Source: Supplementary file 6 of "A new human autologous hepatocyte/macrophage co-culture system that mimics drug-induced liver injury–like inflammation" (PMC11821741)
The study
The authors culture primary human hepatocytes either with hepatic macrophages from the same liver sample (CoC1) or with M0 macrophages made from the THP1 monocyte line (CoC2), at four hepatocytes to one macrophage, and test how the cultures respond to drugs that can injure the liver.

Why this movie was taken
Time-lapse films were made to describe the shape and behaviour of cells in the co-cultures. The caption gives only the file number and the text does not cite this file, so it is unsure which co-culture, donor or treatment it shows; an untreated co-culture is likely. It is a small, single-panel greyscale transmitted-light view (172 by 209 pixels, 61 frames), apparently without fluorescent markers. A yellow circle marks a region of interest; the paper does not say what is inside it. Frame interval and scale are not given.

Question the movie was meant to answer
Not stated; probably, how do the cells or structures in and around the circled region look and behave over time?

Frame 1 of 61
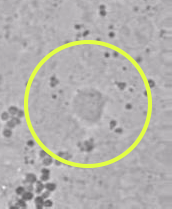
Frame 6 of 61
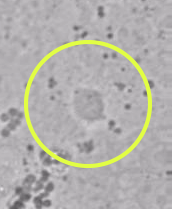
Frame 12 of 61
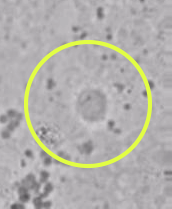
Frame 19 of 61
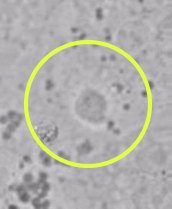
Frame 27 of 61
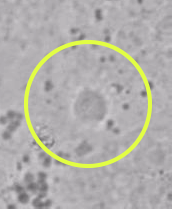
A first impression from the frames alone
A cell-scale body remodels its outline at nearly constant area for half the film, then collapses from one side and vanishes without debris. Seen: the smooth body alternates between angular and round outlines through frame 33, loses a first step of area near frame 34, shrinks faster from about frame 39, is a small block by frame 45 and a faint streak by frame 53. The side away from the droplet pair draws in most, so the remnant ends near the pair. Nearby droplets stay sharp, and the loss starts before the refocus near frame 37. Inference: a long steady phase followed by runaway closure suggests a balance of forces that is lost, such as a thin lobe losing adhesion or an overlap between two cells closing. A reading the notes barely tested is a hole through one thin sheet over another, held open by tension and closed when its rim contracts or protrudes. An actomyosin-squeezed lumen is also possible. Established: transient apertures that open and reseal are known in thin endothelial cells; I know of no basis here for assuming the same in hepatocytes. The background names no such structure, although the authors circled this region.

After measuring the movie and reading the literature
Round cell-like body shrinks away between liver cells
In one film, one round body about the size of a macrophage, lying among cultured human liver cells, roughly keeps its size for half the film and then narrows to a sliver and fades; the paper's supplement already labels this film as a macrophage changing from round to elongated.

What could not be tested comes first. There is no macrophage marker, no height series and no view of the cell afterwards, and the Fig. S3 picture could not be displayed. Identity and mechanism are therefore inferred, from one body in one film.

The first reader's description holds. A smooth, grey, faceted body about 32 px wide keeps its area (787 +/- 13 px, frames 1-33) while its outline shifts between angular and round. A stricter threshold shows a decline of about 10% by frame 33. It is visibly smaller at frame 34, then falls to 682 px at frame 36, 544 at 39 and 245 at 43. An independent edge method misses the low-contrast early frames but confirms the loss, with nothing detected from frame 46. The edge away from the droplet pair retreats about 12 px while the near edge hardly moves. Loss starts before the refocus at frame 37 and continues in sharp frames. A dark dot remains until about frame 55 and a bright seam appears around frames 45-55, then fades.

The reader suggested a lost balance of forces in a lobe, hole or lumen. The supplement instead names the film: the Fig. S3 legend calls file 6 'a transition from a spheric in an elongated M0' in CoC2, and the circle is centred about 3 px from this body. Its size is near that of a round body in file 7, the interior is textured, and it elongates as it shrinks. The text describes macrophages crawling under and between hepatocytes. I favour a macrophage thinning and slipping along or under a border, at about 0.55.

Several results go against that. No full elongated cell appears and about 70% of the footprint is lost. Both round bodies measured in file 7 persisted for 120 of 120 frames, and they are sharper-edged. Texture does not clearly move with the body. A gap closed from one side would look much the same (about 0.22). A canalicular lumen is less likely, since the described pockets were bright and cycled. Hole closure is known in endothelial cells, which is no evidence for it here.

Nothing matching was seen in sampled frames of the five other films. Rounded-to-spindle cells threading beneath hepatocytes are described in rat cultures. The event is real but is essentially what the authors labelled. What is added is one area curve and the caution that the label is unverified.

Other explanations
(1) Gap or hole in a thin hepatocyte sheet closed by one advancing edge: about 0.22. For: faceted outline, one edge moving over a nearly stationary opposite edge, closure into a seam, no emerging cell. Against: textured interior, the authors' label. Over f36-43 a straight line in area fits slightly better (RMSE 20 px) than in radius (28) or exponential (41); eight frames cannot tell rim tension from protrusion. (2) Saccular bile canaliculus or other lumen emptying: about 0.1. For: such pockets open and close in human hepatocytes. Against: they were segmented there as bright objects and cycle every 20-30 min; this dark body closes once; frame interval unknown. (3) Thin lobe or overlap withdrawing, or another cell leaving focus: about 0.12. Pure focus change is disfavoured because neighbouring droplets sharpen at f37 while the body keeps shrinking; a cell rising out of focus on its own is not excluded. (4) Image artefact: about 0.01; no splice or drift accounts for it.

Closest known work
Nearest: PMC11821741 (opened), the same film labelled round-to-elongated M0; what is left as new is an area curve of one body and the point that it fades from view. PMC13511627 (opened passages): rat liver cultures in which small motile cells, likened to Kupffer cells/macrophages, alternate rounded and spindle shapes and thread beneath hepatocyte contacts; same kind of behaviour, different species and cell. PMC4867683 (opened passages): bile canalicular pockets in human hepatocytes and HepaRG open and close rhythmically; here one dark body closes once. PMC5490010 (opened passages): transcellular holes in endothelial cells open transiently and close by lamellipodia-like extensions; different cell type, toxin-related setting. PMC7057271 (opened passages): hepatocytes engulf live CD4 T cells, which persist inside; here nothing stays visible. PMC7247839 (search only): review of cell-in-cell structures in liver.

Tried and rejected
Focus change as cause: loss begins before the f37 refocus and runs on in sharp frames. Drift: the droplet pair moves only about 4-5 px in x. Closure law: too few frames to discriminate. Co-moving versus fixed texture: 0.87 v 0.84 at lag 1, 0.67 v 0.67 at lag 8; cannot decide cell versus hole. Edge-energy segmentation: works on file 7 and on the loss, fails on the steady phase; one file 7 body gave masks varying from 413 to 1365 px, so that method's sizes are rough. Seam before f36: contaminated by the body's halo and a droplet cluster, so whether the border pre-existed is not settled. Granular moving cell as the authors' subject: less likely, since it enters from below the circle and the circle is centred on the smooth body.

